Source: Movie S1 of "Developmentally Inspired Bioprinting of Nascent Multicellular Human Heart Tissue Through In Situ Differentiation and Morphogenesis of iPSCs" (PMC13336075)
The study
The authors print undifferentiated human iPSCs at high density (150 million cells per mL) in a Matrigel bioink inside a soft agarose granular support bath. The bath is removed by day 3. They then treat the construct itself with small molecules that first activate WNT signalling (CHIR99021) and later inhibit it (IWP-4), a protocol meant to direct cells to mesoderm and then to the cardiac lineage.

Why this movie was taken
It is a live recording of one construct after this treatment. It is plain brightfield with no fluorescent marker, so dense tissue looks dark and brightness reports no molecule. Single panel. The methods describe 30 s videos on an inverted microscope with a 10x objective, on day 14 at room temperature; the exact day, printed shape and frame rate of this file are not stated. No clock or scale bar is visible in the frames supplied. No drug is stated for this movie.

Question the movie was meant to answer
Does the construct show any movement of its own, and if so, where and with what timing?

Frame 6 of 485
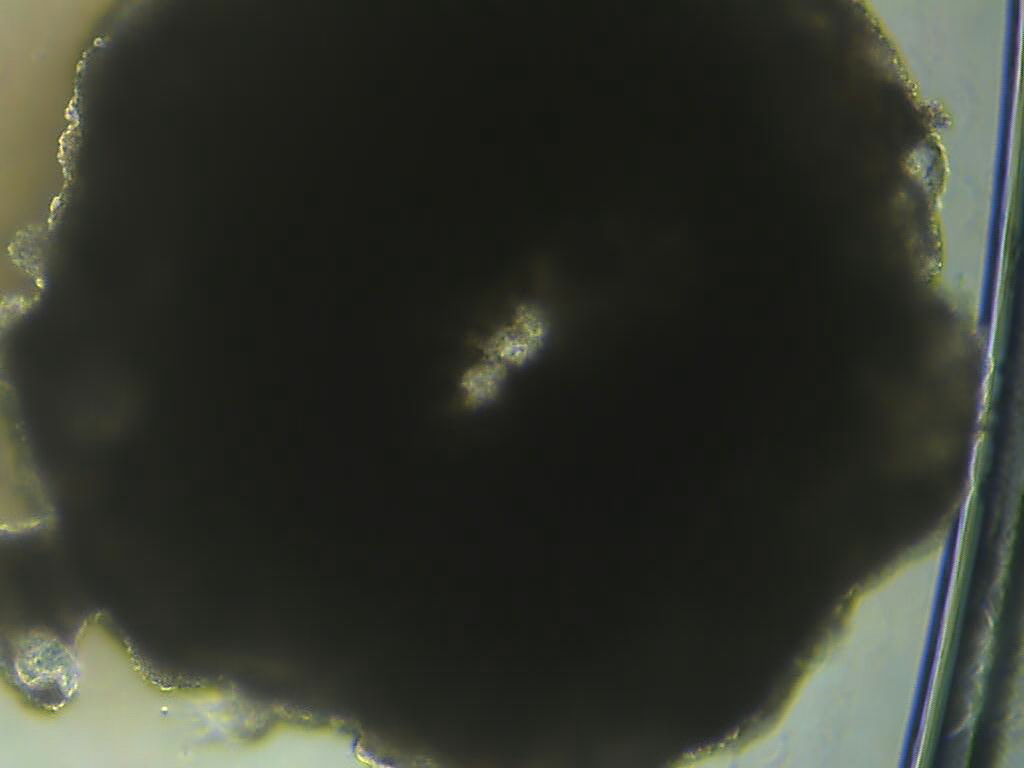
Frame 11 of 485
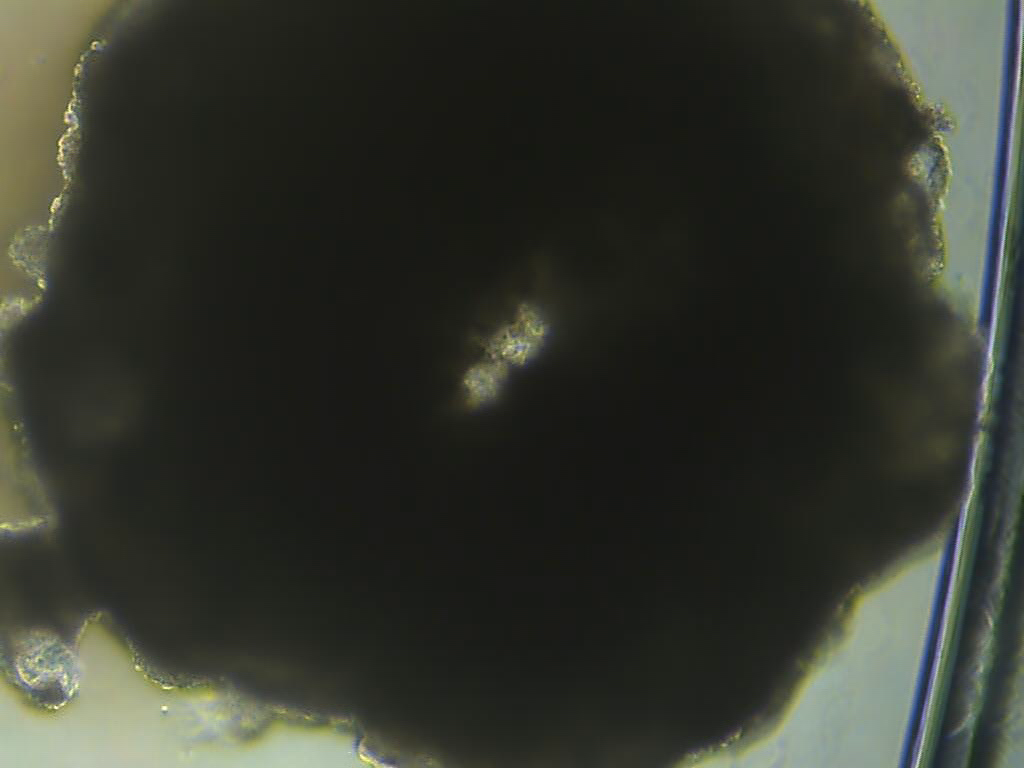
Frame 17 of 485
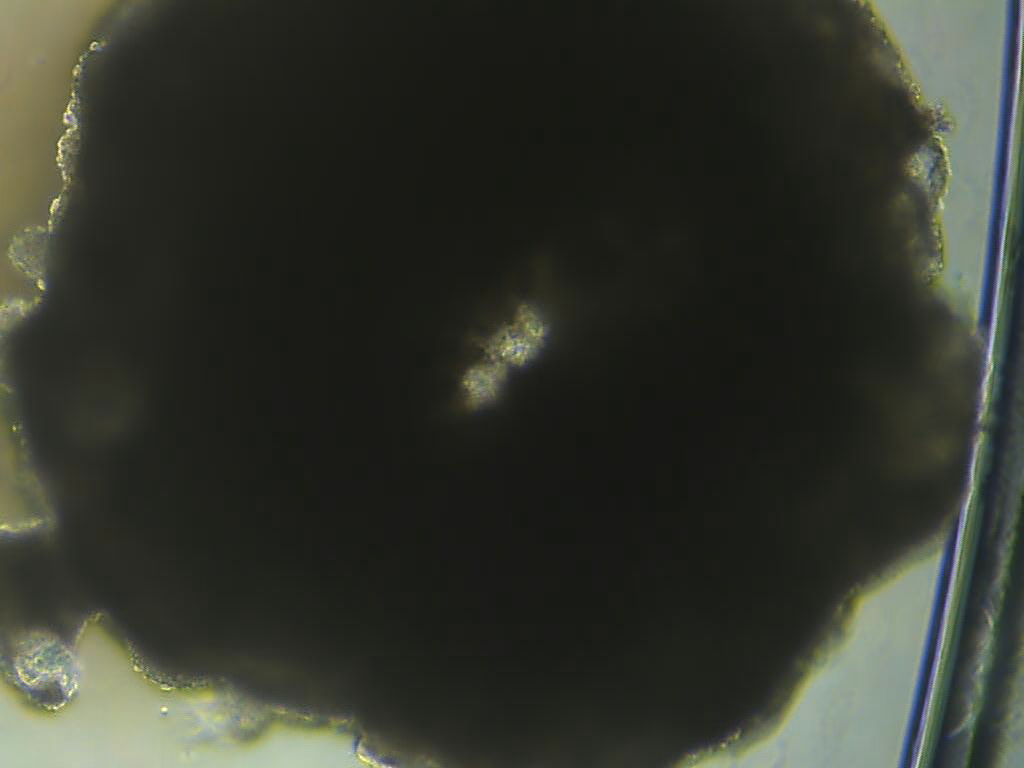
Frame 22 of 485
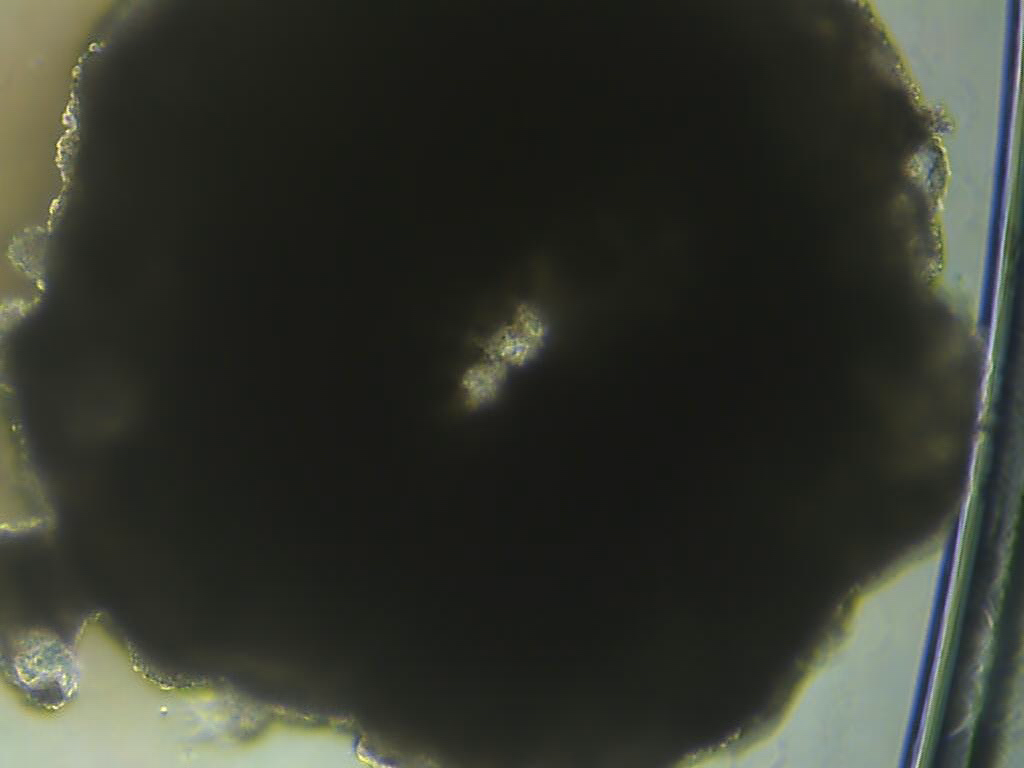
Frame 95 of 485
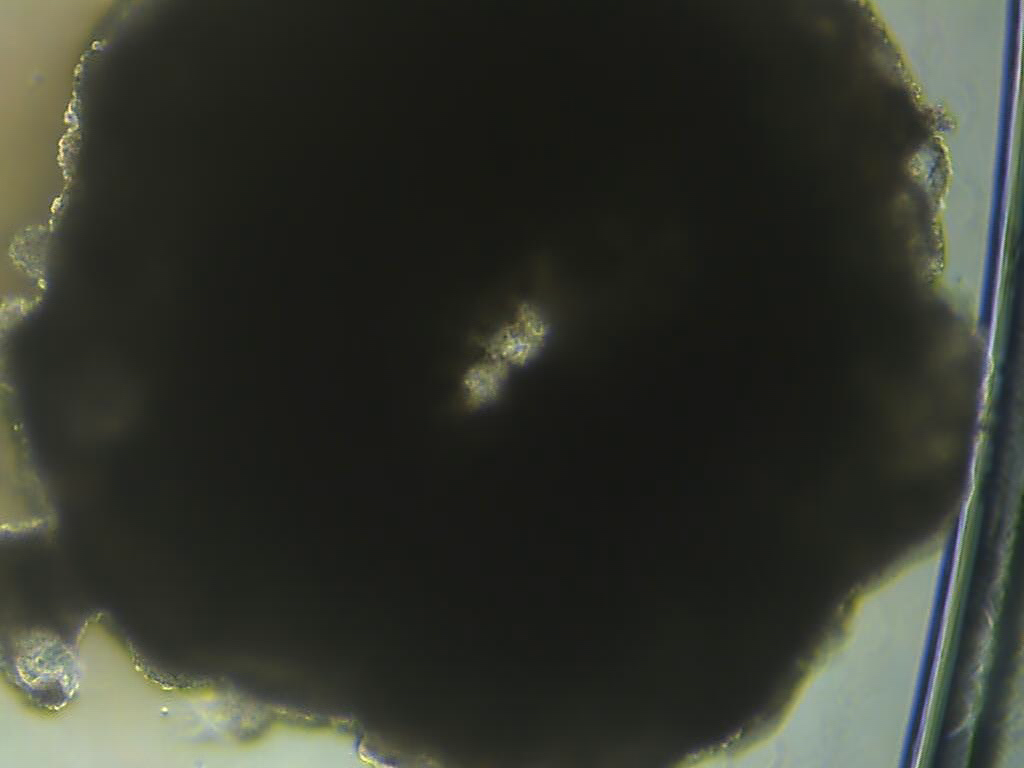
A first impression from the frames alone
Delay of the second movement follows how long the second movement has rested, like a conduction recovery curve with a block limit. Seen, using peak times from the notes (about ±1 frame): I measured the rest from the previous second movement to the next contraction. Rests of about 10, 11, 12 and 13 frames preceded the four missing shifts (after 105, 461, 379, 277). Rests of about 12-13 gave delays of 6-9 frames, 15-17 gave 6-8, 21-22 gave 3-5, 27 gave about 0 to 5, and 31-32 gave about -1 to 2. One relation therefore covers the constant delay, the lengthening, the dropouts, the early return and the failure after the premature beat at 105. Established knowledge: recovering, weakly coupled excitable tissue behaves this way (Wenckebach-type conduction). Inference: a free-running second pacemaker would give a slope of -1 (delay equals its own period minus rest), but the relation flattens at long rests. After each failure the second movement also waited about 31-34 frames instead of firing at its usual 21-22. That argues against an independent oscillator of similar rate and against a passive swing. A coupled, phase-reset oscillator remains possible.

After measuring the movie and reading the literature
Second twitch follows first unless recently used
In one beating bioprinted human heart tissue, a second twitch followed 17 of 23 main twitches after a delay that was longer the less it had rested, dropped out 4 times when its rest was shortest, and moved slightly ahead of the main twitch in 2 beats, only one of which is a clean measurement.

This is one construct in one recording, and no voltage, calcium or timed stimulus exists for it. What follows is about motion; excitation is inferred.

The tissue beats in two steps. First the flanks contract inwards and upwards (M1). Then the central gap and both sides shift towards the wall (M2). Frame-by-frame tracking separates them: two fixed waveforms with free timing explain 94% of the motion.

The reported pattern is real. Of 23 M1 beats with a measured rest, 17 are followed by M2. The delay is about 10 frames after a rest of 11.5, 6-7 after 15, 4-5 after 21 and 3 after 31. Four get no reply, at rests of 9.4-11.7. Three runs lengthen and then drop a beat, the Wenckebach sequence. A recovery curve predicts held-out M2 times to 0.7 frame, against 1.9 for a fixed delay and 4.9 for a clock. Simulated independent clocks give much steeper slopes and more missing beats. Against it, shared event times alone give rho -0.75 (observed -0.92, p about 0.013), and below a rest of 17 the data cannot exclude a clock. M1 is full sized when M2 fails, so M2 is not an elastic rebound.

The claim that one relation covers everything fails. In two beats M2 comes first, about five frames off the curve. In the first, every M2 channel precedes every M1 channel; the second is spoiled by a stage jolt and cannot be verified. M1 cannot have triggered a movement that precedes it.

One reading is that M2's region also has its own rhythm of about 26 frames, reset by M1. M2 intervals are 25.6-26.2 when M1 comes late or not at all, about 20-22.5 when it comes at 11.5-16 frames, and 30-35 when it comes earlier and fails. Human iPSC heart spheroids stimulated with light show this shape (PMC12900431). But leaving out the two M2-first beats, driven conduction predicts slightly better (0.72 versus 0.85 frame), and the free period rests on one interval. Driven conduction with an escape beat is as likely or likelier.

The source text and captions treat Movie S1 as spontaneous beating at about 0.8 Hz, with no second movement or dropout. Its contraction traces could not be viewed. It does report diffuse connexin 43 and peripheral troponin, which fits weak coupling. The only other movie, calcium in a different field, shows synchronous beats. This is a well-measured new case of known heart tissue behaviour, not a new phenomenon.

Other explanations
1. Independent free-running second pacemaker, about 4%. For: under rest 17, M2 intervals are near constant (21.4, SD 0.7) and slope -1 is not excluded (11 beats). Against: simulated clocks give slopes of -0.8 to -1 and more missing responses than the 4 seen; held-out error 4.9 versus 0.7. Its one agreement: clocks also give 2-4 M2-first beats.
2. Passive rebound of M1, about 3%. For: the tissue touches the wall and moves as a whole. Against: M2 absent in 4 full-size M1 beats, delays from about 3 to 10 frames, M2 first in one clean beat.
3. Imaging artefact, about 2%. Against: no duplicates, upper wall barely moves with the beat. The stage jolt at 144-150 is real, spoils the second M2-first beat and may have triggered it; it cannot explain the first, at 123.7.
4. A hidden third site drives both movements in M2-first beats, about 6%. Untestable in opaque tissue.
5. Shared event times inflate the correlation: real but insufficient (surrogate rho -0.75 versus -0.92, p about 0.013; clock simulations).

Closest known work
PMC12900431 (opened by keyword passages), the nearest: optogenetic phase response curves of human iPSC-cardiomyocyte spheroids and a modulated parasystole model. Same: early stimuli have no effect or lengthen the cycle, later ones trigger an early beat, sharp break at 0.38-0.71 of the cycle (about 0.45 here if 25.7 frames is the free period, which rests on one interval). Differs: imposed stimuli and voltage dye there; spontaneous and motion-only here. Left as new: only that a comparable relation appears spontaneously within one bioprinted, in-place differentiated construct in plain brightfield.
PMC7210299 (opened by passages): conduction delays and non-synchronous excitation between clusters in transferred iPSC-cardiomyocyte layers; passages read show no rest-delay curve or dropout sequence.
PMC10932571 (opened by passages): ion channel block in engineered iPSC heart muscle; no beat dropouts in passages read.
PMC4585316 (search result only): slow conduction in mixed strands. PMC11604727 (search result only): group beating in frog heart, 1873.

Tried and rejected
Independent clock (simulated), fixed delay and passive swing. Duplicate frames and drift. One driven curve for all 19 beats, rejected because of the M2-first pair. My earlier statement that M2 leads in two beats, narrowed to one clean beat after the channel check. Reset versus driven conduction: not separable. Any effect of the delay on M1's next interval: none found. Searches for Wenckebach-type block in stem cell heart tissue found no direct match, a limited search of titles and abstracts.

